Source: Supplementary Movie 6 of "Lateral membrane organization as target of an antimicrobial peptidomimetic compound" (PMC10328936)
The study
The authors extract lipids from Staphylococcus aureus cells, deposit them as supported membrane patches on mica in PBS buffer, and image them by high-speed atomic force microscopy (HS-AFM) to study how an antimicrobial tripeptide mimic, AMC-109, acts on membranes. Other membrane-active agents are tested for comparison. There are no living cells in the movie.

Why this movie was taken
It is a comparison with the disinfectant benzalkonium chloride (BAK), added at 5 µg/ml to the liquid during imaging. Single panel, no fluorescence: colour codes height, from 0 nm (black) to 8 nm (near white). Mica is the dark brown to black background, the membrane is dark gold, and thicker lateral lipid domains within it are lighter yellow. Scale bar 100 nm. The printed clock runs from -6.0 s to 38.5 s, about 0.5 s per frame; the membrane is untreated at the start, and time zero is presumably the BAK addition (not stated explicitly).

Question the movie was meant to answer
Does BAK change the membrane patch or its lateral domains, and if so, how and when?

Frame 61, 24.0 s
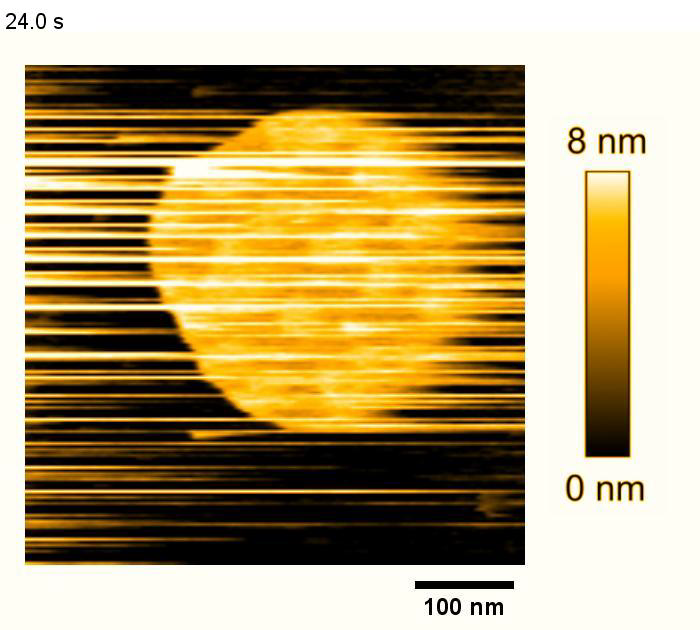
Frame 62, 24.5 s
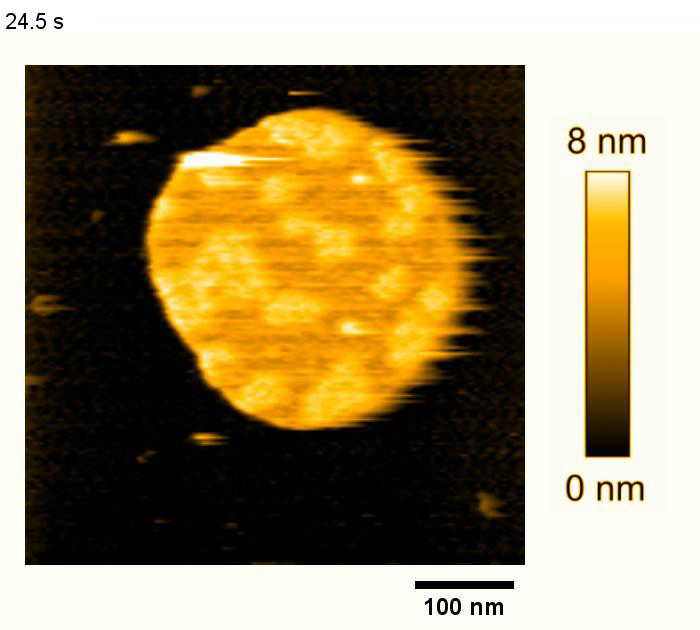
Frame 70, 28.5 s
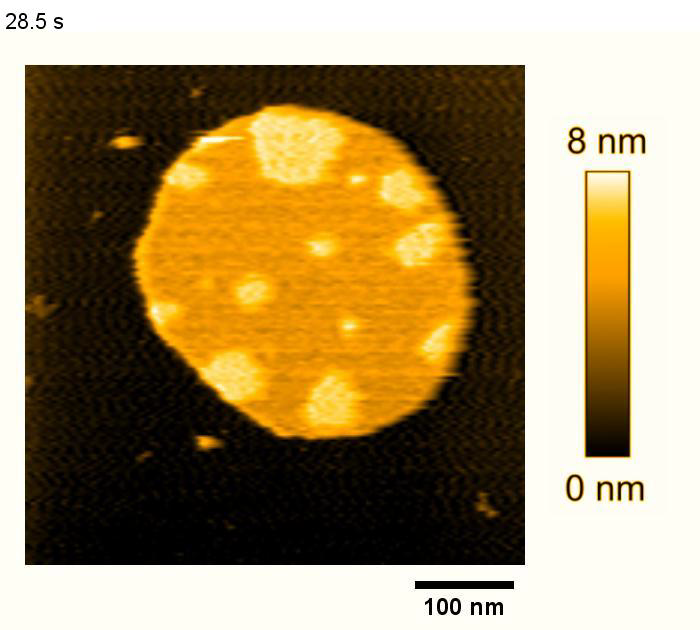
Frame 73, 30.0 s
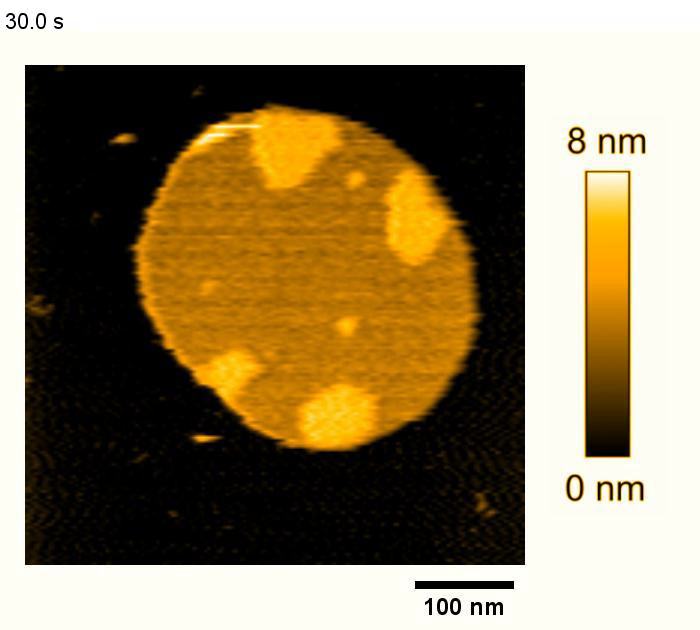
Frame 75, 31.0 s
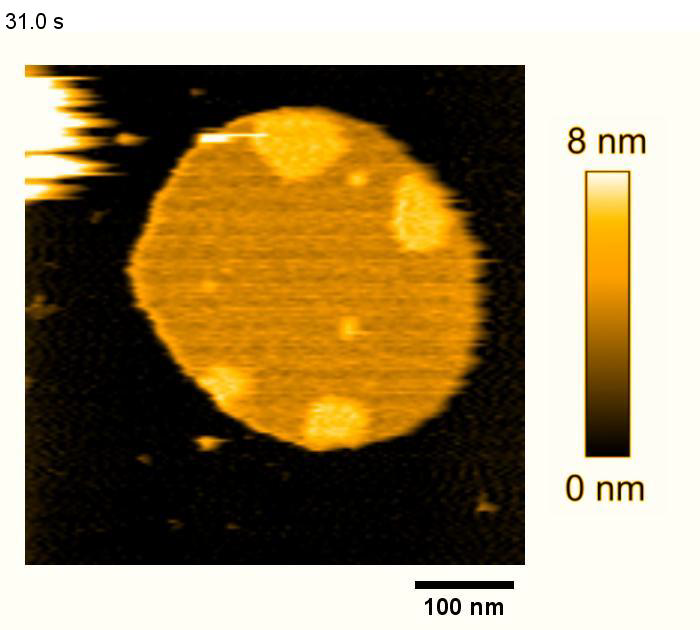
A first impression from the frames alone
Domains that resisted fusion for about 30 s suddenly coarsen just before they dissolve. Seen: from -6.0 to 24.5 s the thick phase stays as many domains, mostly 30-50 nm wide, which touch and separate and do not build lasting large domains. Between 25.5 and 30.0 s the pattern becomes four large rim domains. One pair on the trailing flank necks together and becomes a single oval within about 1 s. Established: line tension alone should drive continuous coarsening, so a long-lived size limit needs an opposing factor such as electrostatic or dipolar repulsion, line-active lipids or substrate drag. Inference: these lipids are anionic and BAK is cationic. BAK may first neutralise charge, removing a barrier to fusion, and only later make the phases miscible. The response would then have two steps: coarsening, then dissolution. The notes describe the fusion but do not ask why it became possible only now.

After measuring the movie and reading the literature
Disinfectant dissolves lipid domains; one pair truly fuses
In one bacterial lipid membrane treated with benzalkonium chloride, most thick patches simply disappeared, while one pair fused for good into a rounded larger patch, so the change was mainly dissolution and not a separate fusion step.

The claim needs three tests that this material cannot supply: replicate BAK movies, fusion per verified contact before and after the change, and variation of salt or charge. Tests that could be run mostly went against a separate fusion step.

Thick domains in untreated S. aureus lipid membranes are small and uniform, and the authors say they do not merge. The first reader proposed that BAK neutralises charge, so that domains first fuse and only then dissolve. 

What is seen is mainly loss. In the ten clear intervals from 26.5 to 31.5 s, linking found 8 losses and 1 merger. Between 24.5 and 30.0 s the thick phase loses 58% of its area, while mean domain area is flat to 28.5 s. A large cluster at 24.5 s comes apart within two seconds. The patch also expands in this window. Fusion and dissolution thus overlap. Nor can the onset be called sudden, because 22.5-24.0 s is unreadable and imaging improves abruptly afterwards.

Part of the observation is nonetheless real. Earlier contacts are reversible, 27 mergers against 24 splits in 14 intervals. Of 392 earlier components, 2 were compact and above 2800 nm2, whereas 14 of 15 later frames contain such a domain, and degrading late frames does not hide it. One fusion is unambiguous in shape: two rim domains join at 29.0 s, the cleft fills within a frame, and the product becomes rounder, with fluctuation, by 33 s. Its area matches the sum of its parents, although area readings vary by about 25%.

Why that pair fused is untested. The height step at the domain edge rises from about 2.0 to 2.7 nm, and is 0.9-1.4 nm under AMC-109, where domains cluster without fusing. That would suit higher line tension, proposed for peptide-induced raft coalescence (PMC11295182). But imaging improved at the same time, similar steps earlier gave no lasting fusion, scales differ between movies, and clipped mica prevents a test of thinning. Charge neutralisation is less favoured, since AMC-109 is also cationic and reaches near neutrality in simulations without producing fusion, but it is not excluded.

The paper prints the large rim domains in Fig. 6, describes clustering followed by dissolution, and calls this strikingly similar to AMC-109. What remains is small: one imaged lasting fusion in one BAK movie, concurrent with dissolution, a new case of a known kind.

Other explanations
1. Raised line tension from a larger height step favours fusion (about 0.3 as a contributor). For: step 1.1-2.1 nm before 20 s, 2.0-2.1 at 24.5-25.0 s, 2.3-2.6 at 25.5-28.5 s, 2.46-2.77 at 29-34 s; AMC-109 clusters, without fusion, have 0.9-1.4 nm; fused domain rounds; the mechanism is proposed for peptides. Against: image quality improved together with the step; steps of 2.0-2.1 nm at 7-11 s gave no lasting fusion; z-scales of the two movies were not cross-calibrated; thinning of the continuous phase could not be tested, since mica is clipped to black in all but 1 of the frames examined, and domain tops vary 6.1-7.2 nm (base plus step). Line tension was not measured.
2. First reader: charge neutralisation first, mixing later (about 0.15). For: anionic lipids, cationic agent. Against: no separate first step; AMC-109 uptake stops near neutral charge in the paper's simulations yet its domains do not fuse; screening in PBS is short-range (established). Charge, salt and dose were not varied, so not excluded.
3. Lipid exchange from small to large domains (about 0.1). For: top domain grows. Against: total area falls; streak contaminates that domain.
4. Imaging artefact (about 0.05 for the whole effect). For: abrupt change at 24.5 s. Against: degraded-frame control, progressive change in clear frames. 
These can act together, so the figures do not sum to one.

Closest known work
Nearest: PMC11295182 (opened by passages). Antimicrobial peptides make rafts coalesce at constant phase fraction in vesicles, attributed to selective thinning and higher line tension. Same: membrane-active agent, domain growth by coalescence. Differs: scattering, cholesterol rafts, no BAK, no simultaneous loss of the phase. 
PMC11440642 (opened): same group and lipid system, N-alkylamide 3d clusters, slows and dissolves domains; no fusion in the passages read. 
PMC11348069 (opened by passages): nona-arginine clusters DPPS, then ordered domains dissolve. 
PMC10328936 (source, opened). 
Left as new: one directly imaged, area-conserving (within about 25%) fusion under BAK, and its overlap with dissolution.

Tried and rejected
First segmentation had a wrong pixel size, areas discarded; scale corrected to 99 px per 100 nm. Connected-component size rejected as a coarsening measure, since touching domains merge before 25 s. Absolute thinning relative to mica: tried, not usable, one frame with unclipped mica. Texture of fused domains against AMC-109 clusters: rejected after frame 72, masks contaminated, colour scales differ. Fusion per verified contact before 25 s: not possible at 0.5 s per frame; connectivity changes used instead. Movie 1 not measurable. Not runnable from the data: replicate BAK movies, salt, charge, dose. Other searches gave nothing closer.

